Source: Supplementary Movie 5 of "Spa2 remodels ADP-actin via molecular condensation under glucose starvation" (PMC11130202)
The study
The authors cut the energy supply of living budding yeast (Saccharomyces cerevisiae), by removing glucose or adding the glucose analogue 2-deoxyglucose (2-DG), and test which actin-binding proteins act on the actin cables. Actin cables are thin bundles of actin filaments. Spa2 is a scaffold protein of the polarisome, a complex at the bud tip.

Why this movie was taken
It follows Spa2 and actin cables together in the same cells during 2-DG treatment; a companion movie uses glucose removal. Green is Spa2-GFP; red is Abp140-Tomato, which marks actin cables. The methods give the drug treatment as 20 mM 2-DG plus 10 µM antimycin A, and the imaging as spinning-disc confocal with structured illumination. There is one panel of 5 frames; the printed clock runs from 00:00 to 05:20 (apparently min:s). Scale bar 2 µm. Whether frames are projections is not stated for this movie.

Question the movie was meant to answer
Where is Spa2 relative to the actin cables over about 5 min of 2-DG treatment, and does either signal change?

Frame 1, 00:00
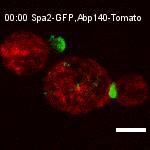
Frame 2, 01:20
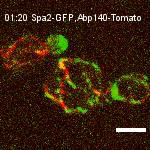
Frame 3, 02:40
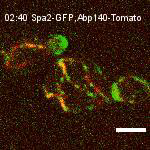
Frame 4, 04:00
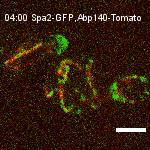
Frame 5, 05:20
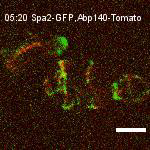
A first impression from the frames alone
Within 80 s Spa2 appears along actin strands across the mother while the neck stays Spa2-rich. Seen: at 00:00 Spa2 is a compact neck band plus a few specks in this mother. At 01:20 it lies along curved Abp140 strands micrometres from the neck, and the neck is still dense. Known: Spa2 is a polarisome scaffold found mainly at growth sites and the neck, so side-binding to mother cables is not its usual place. Inference: energy loss may release or expose an actin-binding pool, perhaps from the cytosol rather than from the neck. Caveat: contrast and compression change between these two frames, so weak Spa2 strands could have been hidden at 00:00. With no untreated control, the drug as cause is not shown.

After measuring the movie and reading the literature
Energy-starved yeast move Spa2 onto actin cables
In one yeast mother cell given an energy-blocking drug, the bud-site protein Spa2 lies along actin cables in all four later frames (80 s onward) while also still filling the neck, but the first frame is too different in quality to show when this began, and the source paper already reports and counts it.

Budding yeast keep the scaffold Spa2 where the cell grows: the bud tip, and the neck before division. The reader saw that 80 s into 2-DG treatment Spa2 lies along actin strands far inside a large-budded mother while the neck stays bright.

The baseline fails first. Frame 1 is a different kind of picture: its green floor is clipped and its red noise is about twenty times lower. Its red channel is not clipped, yet shows no crisp cables in this mother, so missing Spa2 strands there mean little. A linear remapping of frame 2 still leaves 7-13 times more strand pixels than frame 1, so simple clipping is not enough, but focus, projection or smoothing could be. Onset within 80 s is not shown.

The later state is real in this one mother, in 4 of 4 later frames. Strands cover 23-34% of the cell, reach about 4.4 um from the neck, and match Abp140 better than any rotated version. The correlation values themselves are inflated by compression. The neck stays bright.

Other movies give mixed counts. Full-length strands are visible in Movies 4 and 6, but green ridge rises clearly in 1 of 3 Movie 4 cells and 1 of 2 wild-type Movie 6 cells, the latter not visible at time 0. The single hxk2 delete mother does not change. Movie 6 is labelled Abp140-3GFP; its polar pattern, unlike Movie 1, suggests it is Spa2 as described. The 1-535 fragment brightens in 6 of 6 cells within 1 min, though already on cables; the shorter fragments do so in 0 of 12.

The explanation, that energy loss makes Spa2 bind actin, is the paper's thesis. It cites this movie for the relocation, shows +glucose, starvation and 2-DG together, and counts cells with both cable and bud-tip Spa2 as the largest class after 5 min without glucose. It repeats the result in mutants and against phalloidin with 2-DG, which answers the reader's wish for an Abp140-independent label. Spa2(1-535) is diffuse in the act1-125 mutant.

Untested here: the drug as cause, and where the cable pool comes from. Neck and mother signals fall together in frames 2-5, as does red, which fits bleaching (inference) and neither shows nor rules out transfer in the first interval. The paper's model has Spa2 leave the polarisome; I found no tracing experiment. This movie adds nothing to that question. An ordinary result, already in the source paper.

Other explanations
1) Display, focus or processing change between frames 1 and 2. FOR: clipped green, about 20-fold lower red noise, no crisp red cables at 00:00, quieter frame 1 in Movie 4 too. AGAINST: linear remapping leaves 7-13 times too many strand pixels; Fig. 1h +glu shows cables with Spa2 still polar. About 35% for most of this cell's apparent jump; about 5% for the paper's result.
2) Tomato bleed-through or chroma compression. FOR: background R-G r of 0.6-0.96. AGAINST: strands of unequal colour; single-colour Spa2-GFP in Fig. 1j and Supplementary Fig. 2d. Under 5% as main cause.
3) More or thicker cables, with no change in Spa2 affinity. FOR: the paper measures cable growth. AGAINST: +glu cells have cables without clear Spa2 (Fig. 1h). About 15%.
4) Cytosolic rather than neck pool. No test possible here. FOR: neck retained. AGAINST: paper's model of polarisome release, itself without a tracing experiment that I found. About 50%.

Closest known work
PMC11130202 (source; text and figures opened): the same result, with controls, counts and mechanism; left over are onset time and which pool moves, and this movie settles neither. PMC6838200 (opened passages): same group, 1 h energy depletion; Aip5 leaves tip and neck for cytosolic foci, Spa2-GFP condensates imaged; condensates rather than cable decoration. PMC5349148 (opened passages): Abp140-GFP cables persist after 80 min without glucose; no Spa2 in the passages found. PMC6737964, PMC4832064, PMC12440208: abstracts only; Spa2 partner Aip5, and other cable proteins. Nothing is left as new.

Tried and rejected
Neck-to-mother budget across frames 1-2 (green clipped). R-G correlation as a number (background correlates as strongly). Background + 6 SD threshold on frame 1 (threshold 1.6, 74% of mother passes). Area and fraction columns of a check (background strip touched the scale bar). Panel-wide ridge values of a check (include label text), replaced by per-cell values in a check. Movie 6 neck intensity (saturated near 250). Movie 6 WT rising cell as clean onset evidence: not visible at 0 min. Hand-placed circles; the Movie 8 '535 left' circle is partly off its cell.

